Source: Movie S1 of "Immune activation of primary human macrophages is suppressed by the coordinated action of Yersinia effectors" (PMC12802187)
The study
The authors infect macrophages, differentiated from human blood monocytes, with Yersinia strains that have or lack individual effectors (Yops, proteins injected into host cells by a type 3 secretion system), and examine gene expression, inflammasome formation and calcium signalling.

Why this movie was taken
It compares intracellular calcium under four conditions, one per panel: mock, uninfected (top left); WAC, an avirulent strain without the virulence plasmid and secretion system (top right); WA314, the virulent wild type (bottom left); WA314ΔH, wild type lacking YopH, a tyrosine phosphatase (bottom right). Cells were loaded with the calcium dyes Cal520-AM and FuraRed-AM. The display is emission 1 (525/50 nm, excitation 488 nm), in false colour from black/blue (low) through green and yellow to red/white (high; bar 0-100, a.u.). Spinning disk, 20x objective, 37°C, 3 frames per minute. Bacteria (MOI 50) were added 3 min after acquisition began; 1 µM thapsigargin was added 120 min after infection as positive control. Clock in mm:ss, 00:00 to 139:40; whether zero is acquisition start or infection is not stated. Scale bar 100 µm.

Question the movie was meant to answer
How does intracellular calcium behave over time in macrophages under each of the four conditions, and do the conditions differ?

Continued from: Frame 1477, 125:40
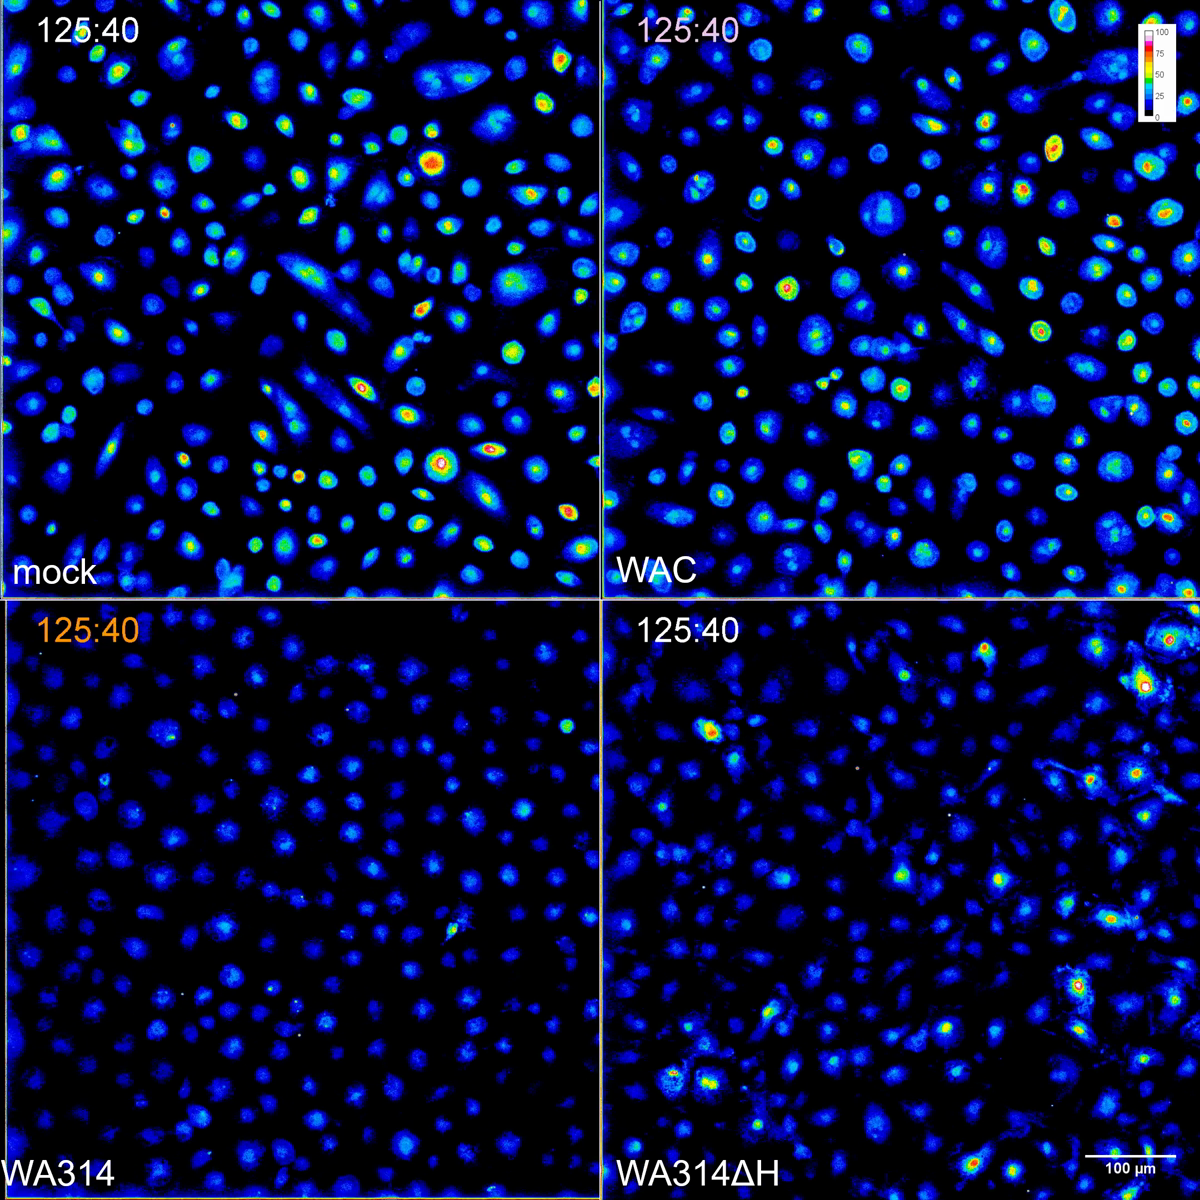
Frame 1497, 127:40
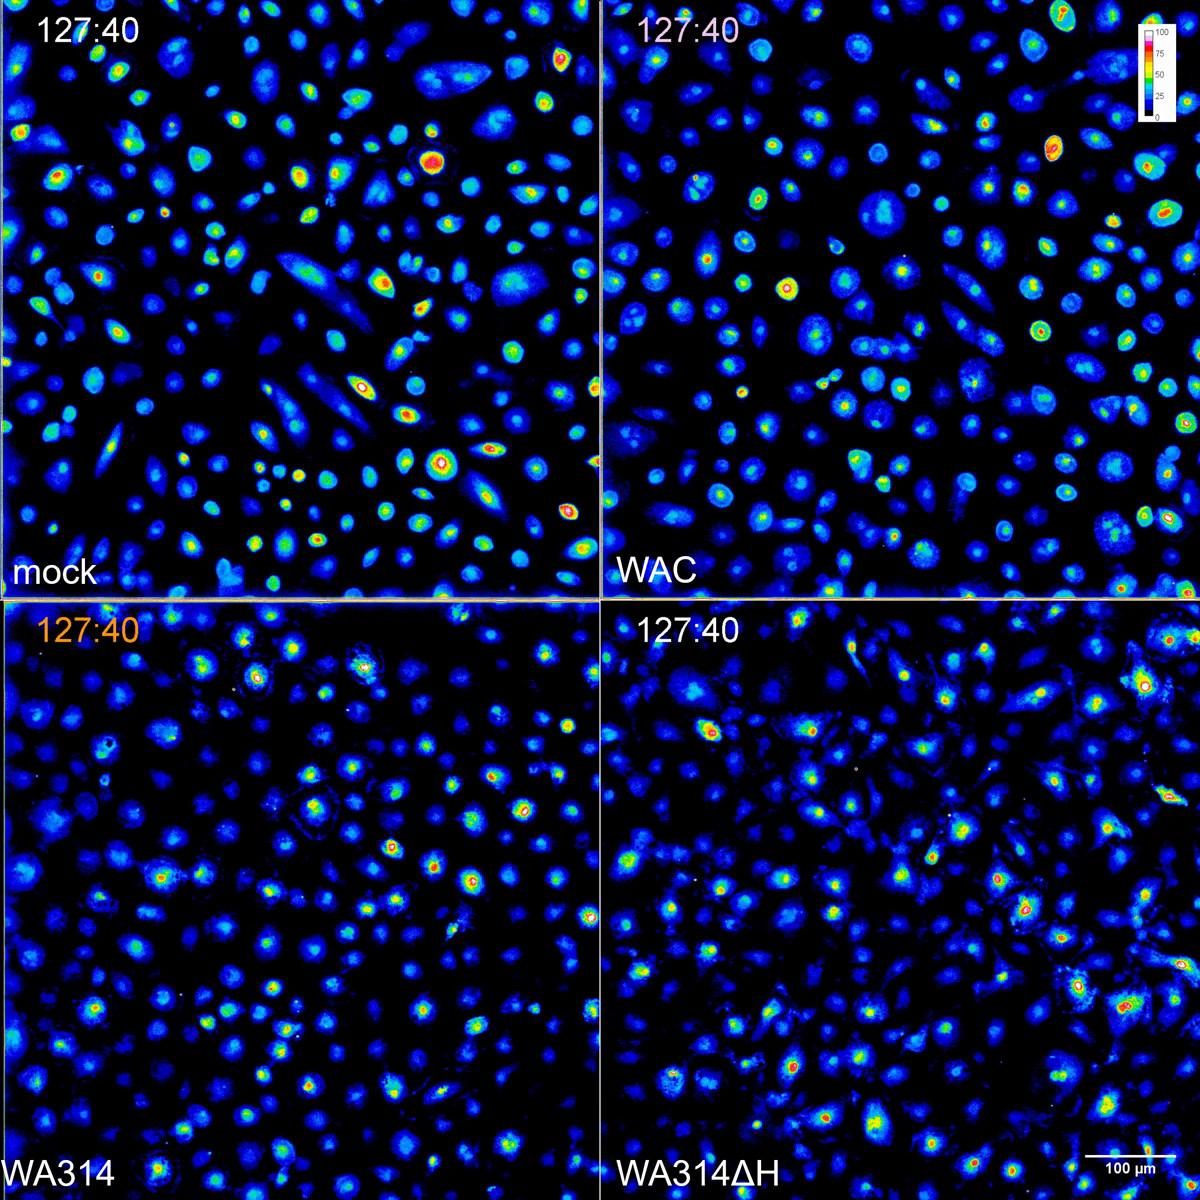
WA314 macrophages now raise calcium a second time, so the lack of refiring I noted at 125:40, and attributed possibly to YopH, was a delay rather than a lasting block. They stay almost flat until 126:40, then many brighten by 127:20. By 127:40, cells across the field range from a quarter of full scale to near its top, though many remain low.

WA314ΔH cells join one by one from 125:40, and most that rise stay raised through 127:40. This fits progressive ER leak with store-operated entry better than the brief firing I suggested. The early peak in both populations was then probably separate, perhaps ATP-driven release, with SERCA block taking hold later.

WA314 peaked first but rose again about a minute after ΔH, and its cells turn on within a narrower window than the staggered ΔH cells, so order of addition alone does not easily explain the lag. YopH may slow store-operated entry, but uneven drug mixing remains possible. Mock and WAC largely hold their plateau, with some WAC cells easing.

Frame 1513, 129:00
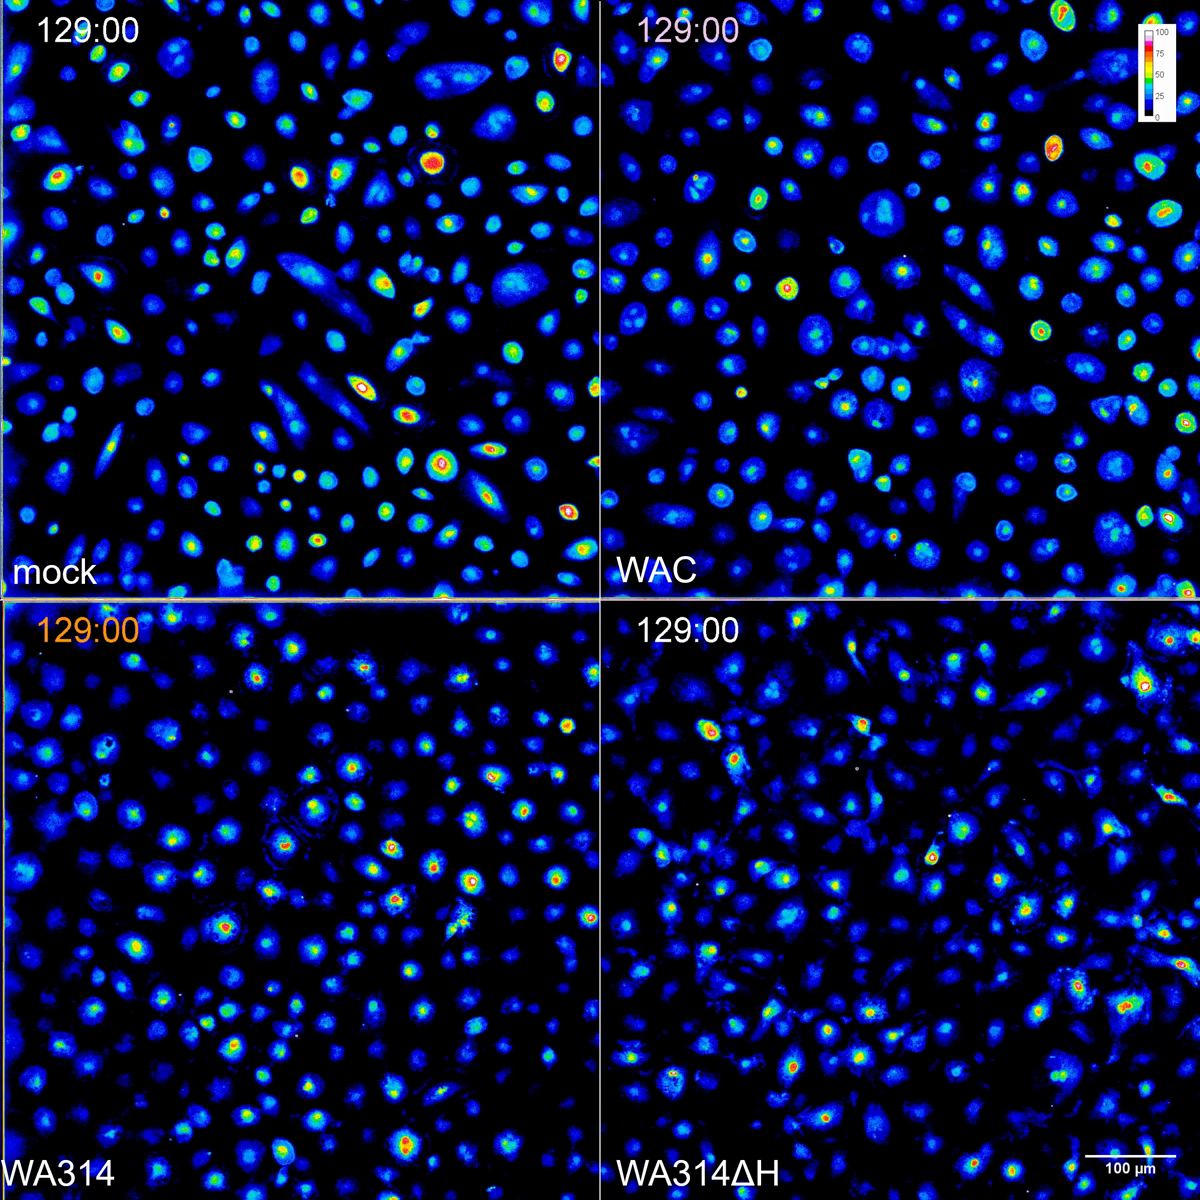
Yop-injected macrophages now rise and recover cell by cell, while mock and WAC hold a slowly easing plateau. In WA314ΔH, several cells raised at 127:40 have dimmed by 129:00. One rises at 128:00 and is already falling by 128:20, whereas others climb from 128:20 to 128:40 and remain high. My 127:40 reading that most rising ΔH cells stay raised therefore no longer holds.

WA314 cells behave similarly. Two of the brightest at 127:40 have fallen well below their peaks, while others reach the upper half of the scale, so recruitment continues.

Each injected cell may be emptying its leaking store at its own time, with extrusion then clearing the calcium; brief bursts of store-operated entry are an alternative. The steadier mock and WAC levels suggest that entry balances extrusion better there. Because both injected populations show this pattern, a shared effect of other Yops or infection now seems likelier than YopH, though uneven drug delivery remains possible.

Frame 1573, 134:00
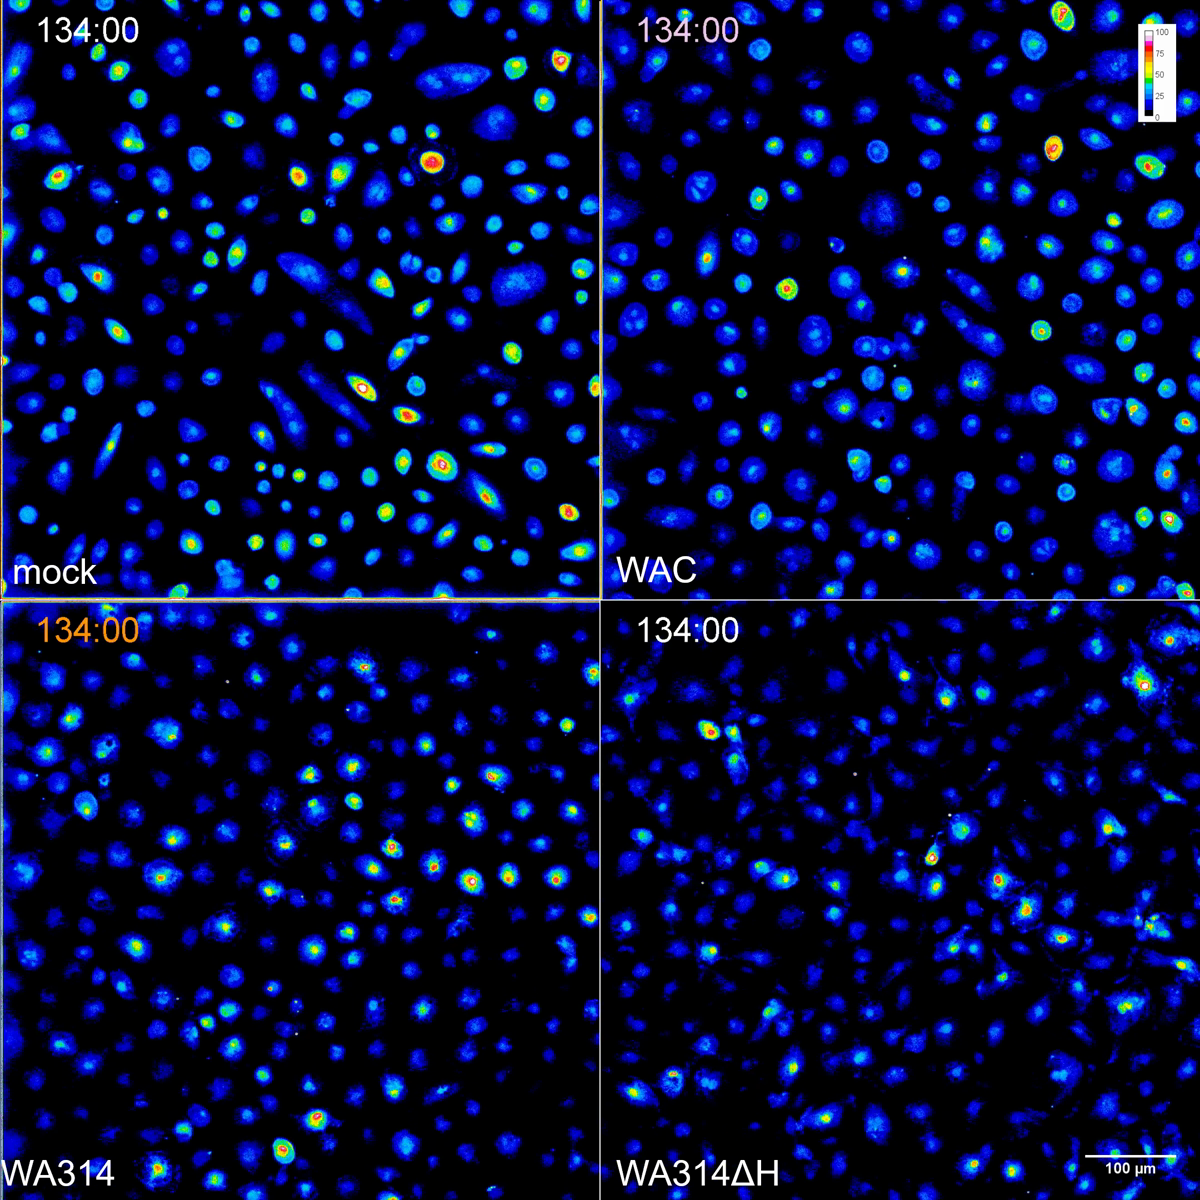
WA314ΔH and WA314 macrophages both keep pulsing calcium out of step, 11 minutes after the apparent thapsigargin addition, while each population as a whole quiets. In WA314ΔH, one cell high at 129:40 is near baseline by 130:40. Others are raised at 129:00, low at 132:20 and raised again by 134:00. Such repeats contradict my 129:00 idea that each cell empties its leaking store once. They probably reflect either intermittent plasma-membrane entry, or ER refilling because SERCA is not fully blocked; calcium-free medium would separate these.

In WA314, many cells bright at 129:00 have dimmed and most sit low, but about a quarter of the cells pulse during these five minutes, against about 40% in WA314ΔH, and a minority stay continuously high. Pulsing therefore does not require loss of YopH, which again points to other Yops or infection itself.

Mock and WAC cells do not pulse, and largely the same cells stay bright throughout. Mock eases by about a sixth and WAC by nearly a quarter since 129:00. Sustained entry probably still nearly balances extrusion in mock, while WAC cells clear somewhat faster.

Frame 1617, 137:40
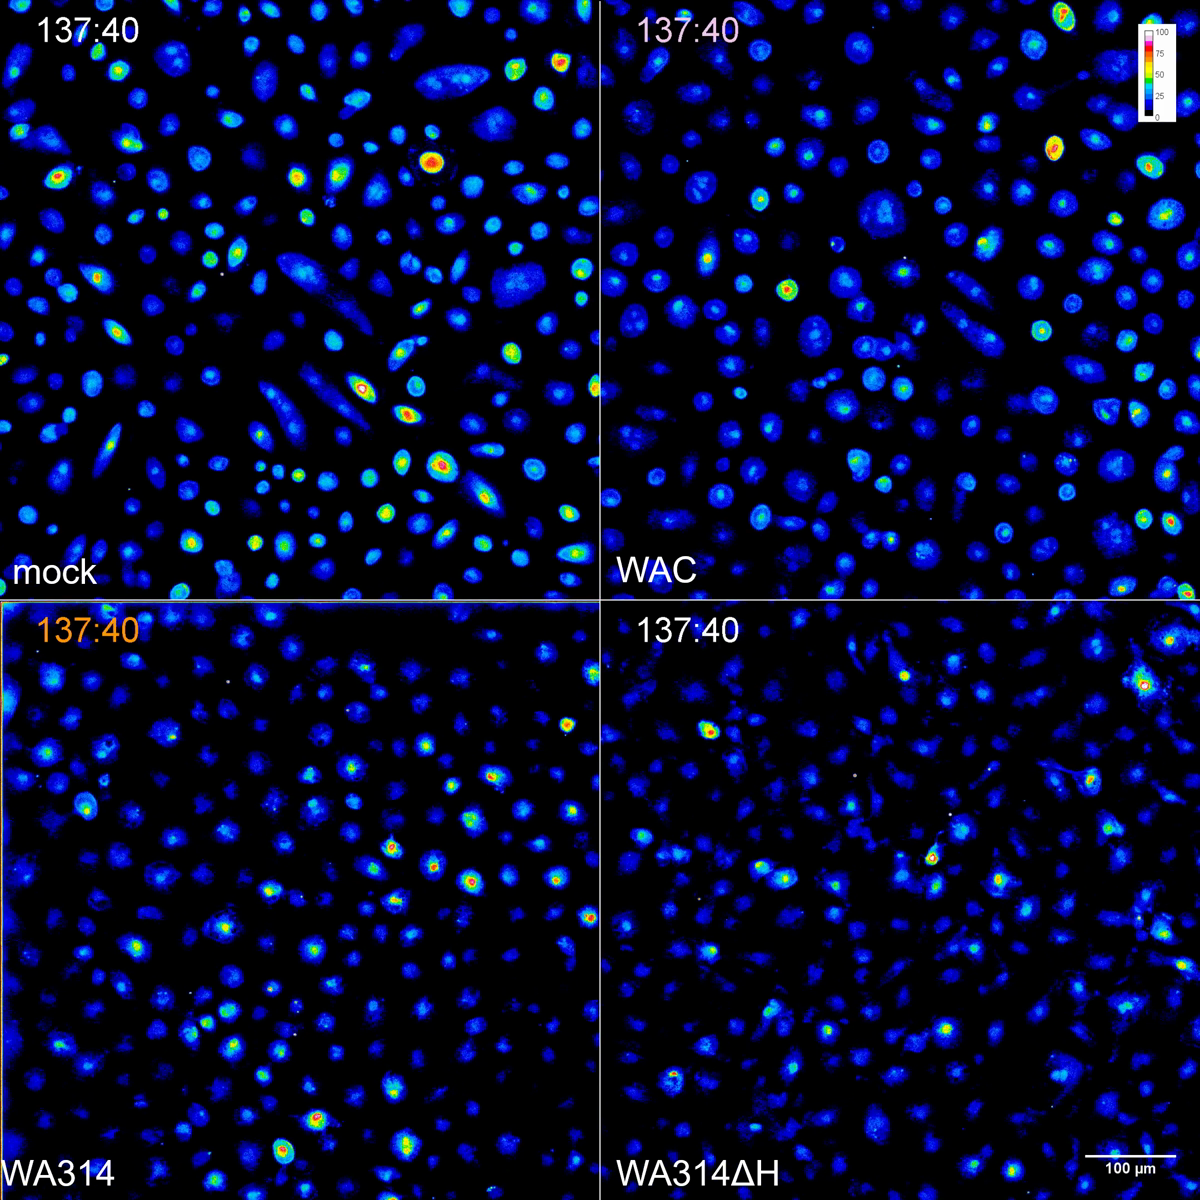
WA314 and WA314ΔH macrophages both still raise and clear calcium individually, and WA314 cells now pulse at least as often. In WA314, about a quarter of the cells pulse between 134:00 and 137:40, some of them small cells that return to baseline each time, others large bright cells that dip and recover. In WA314ΔH about a fifth pulse, and fewer are high at once than before. One ΔH cell high at 134:00 is low by 135:20, high again at 136:40 to 137:00 and falling by 137:40.

Cells that repeat do so about every two minutes in both populations, which suggests a feedback cycle in which rising calcium curbs its own source. Nearly 15 minutes of thapsigargin should make ER refilling difficult, so intermittent entry is probably the likelier source if the drug reached these cells fully. Because WA314 pulses as readily as ΔH, YopH does not limit this late activity, and other Yops or infection itself are better candidates for making entry intermittent. It also shows that WA314 cells can generate repeated calcium signals when a trigger bypasses the receptors.

Mock and WAC cells ease slightly with almost no turnover, consistent with sustained entry nearly matched by extrusion.

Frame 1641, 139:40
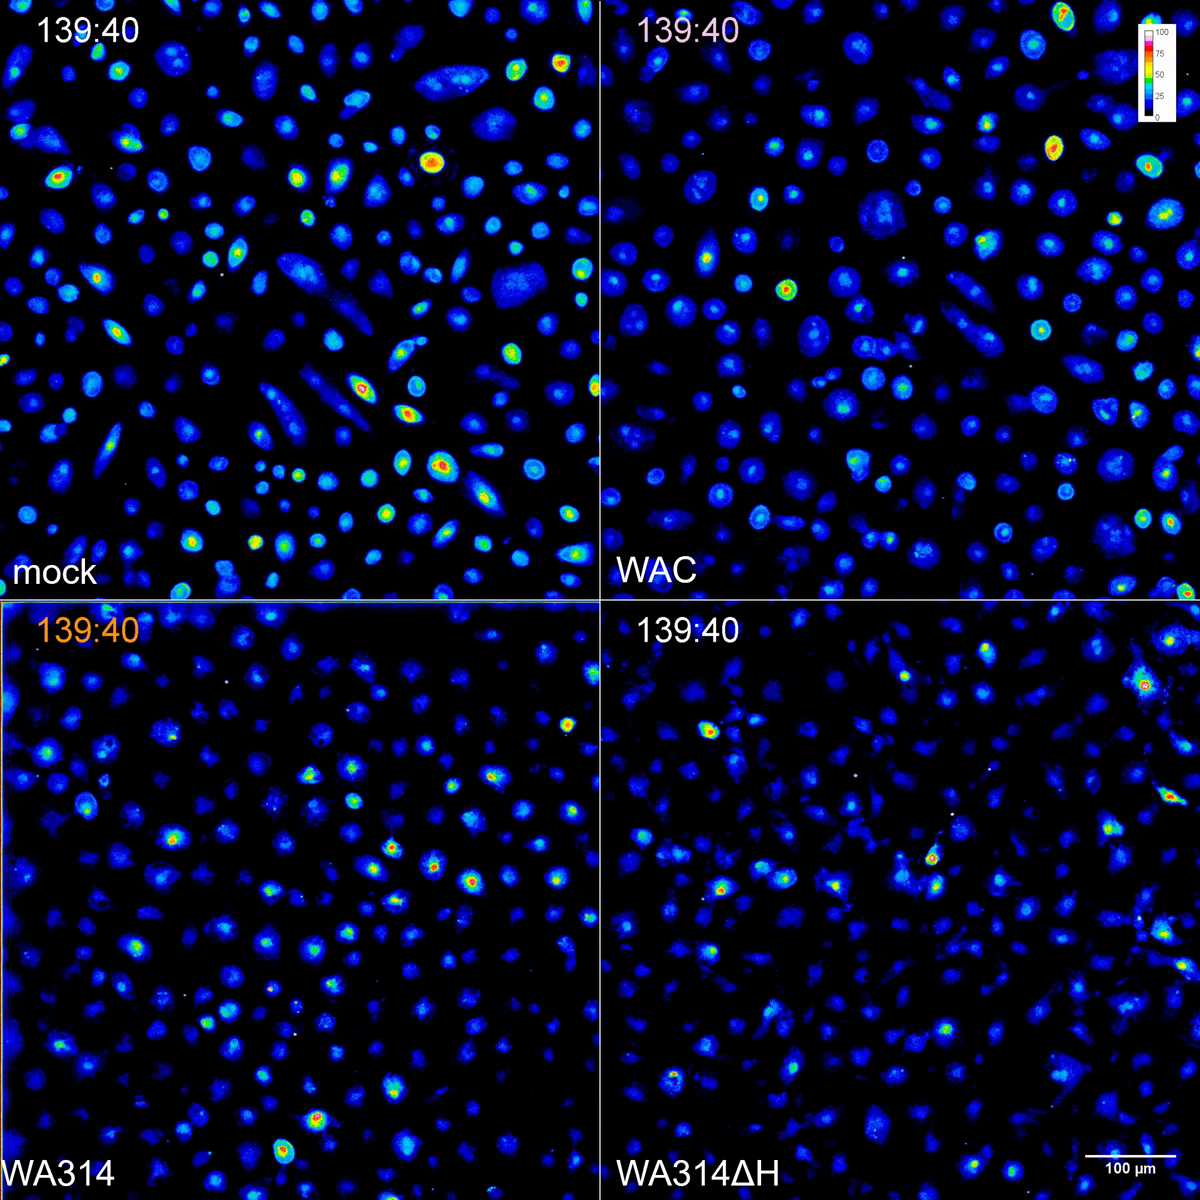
WA314 and WA314ΔH macrophages are still pulsing calcium one by one as the movie ends. In WA314ΔH, two cells raised at 137:40 clear within 20 to 40 s, and another flashes at 138:00 and recovers by 138:40. Others rise between 138:40 and 139:00, two of them staying high to the end. One raised at 137:40 dims, then rises again at 139:40, which favours intermittent entry or release over a single emptying of the store. WA314 cells turn over about twice as often, several newly raised by 139:40 while others fade. Mock and WAC hold an easing plateau, probably through entry nearly balanced by extrusion.

Overall, WAC macrophages fired asynchronously throughout infection, at several times the mock rate. WA314 cells fired like the others for about 20 minutes after the planned addition, then fell silent, below mock, despite releasable stores. ΔH cells matched WAC until about an hour, then faded to the mock rate by about 100 minutes. This is consistent with YopH being needed for the early silencing, with other Yops or desensitisation limiting ΔH cells later, but single fields cannot prove it.

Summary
Macrophages keep cytosolic calcium low with plasma-membrane pumps and SERCA. Receptor signalling can release ER calcium through IP3 and then open store-operated entry. At 00:00 all four populations were quiet, and scattered cells fired even before the planned addition of bacteria at 03:00. No population rose together during infection. Until about 20:00 all four fired at similar low rates. WAC macrophages then fired singly and repeatedly until 122:40, at 10 to 18 new rises per 100 cells per minute, against about four to six in mock. WA314ΔH cells matched WAC at 20:00–55:00, fell behind from then, and faded to the mock rate by about 103:00. WA314 cells thinned out from about 27:00 and were almost completely silent after 35:00, below mock.

At 123:00, the apparent thapsigargin addition, all four populations stepped up together, about 2.5-fold in mock and WAC and 1.6-fold in the injected populations. Mock and WAC climbed again from 124:00 to about 126:00 and then eased slowly, probably through calcium entry nearly balanced by extrusion. WA314 and WA314ΔH peaked by 123:20–124:00 and largely fell by 125:20. Their cells rose again from about 125:40 in ΔH, out of step, and from about 127:00 in WA314, more nearly together. Both then pulsed to 139:40. The silent WA314 cells therefore held releasable calcium.

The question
The movie answers this largely. During infection, calcium appears as brief, asynchronous single-cell transients, and the conditions differ after the first 20 minutes: WAC highest and sustained, mock low and steady, WA314 silenced, and WA314ΔH as active as WAC at first and then declining. The ΔH–WA314 contrast (37:20–55:00, about 12 against 0.1 new rises per 100 cells per minute) is large and fits YopH being needed to silence signalling. ΔH exceeded mock about twofold or more between 23:00 and 63:00, but not after about 103:00. In neutrophils, YopH blocks integrin-driven calcium flux and reduces phosphorylation of PLCγ2 (PMC7241846), which supports this reading. The thapsigargin difference between injected and non-injected cells is plain (125:40), though uneven drug delivery could contribute. One field per condition and one dye channel that cannot correct for loading or cell thickness leave the generality and the absolute calcium levels open.

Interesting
1. Both Yop-injected populations answered thapsigargin with a peak, a fall and later pulses about two minutes apart instead of a plateau, and WA314 pulsed as often as ΔH by 134:00–139:40. Store-operated entry may be weakened or intermittent through Yops other than YopH, with the first peak perhaps ATP-driven. I am confident of the pattern, not the cause. Calcium-free medium with readdition, apyrase, and a strain injecting no Yops but carrying the secretion system would help.

2. By 122:40 WA314 cells are lobed and compact, while ΔH cells look more ragged, with tails and fragments beside them, clearer once the signal rises (123:00, 125:40). Other Yops may collapse the cytoskeleton while adhesions persist without YopH, which in other cells dismantles focal adhesions. Confidence is moderate for the shapes and low for the mechanism. Staining actin, paxillin and a membrane marker, plus a death dye, would test it.

3. WA314 cells fired normally for about 20 minutes after the planned addition and then fell silent, even below mock (19:40–37:20). This delay may be the time needed to inject enough YopH, and the loss of spontaneous firing suggests that it too depends on tyrosine kinases. The timing is fairly certain, the cause a guess. A translocation reporter in single cells, and a Syk or Src inhibitor on uninfected cells, would test it.

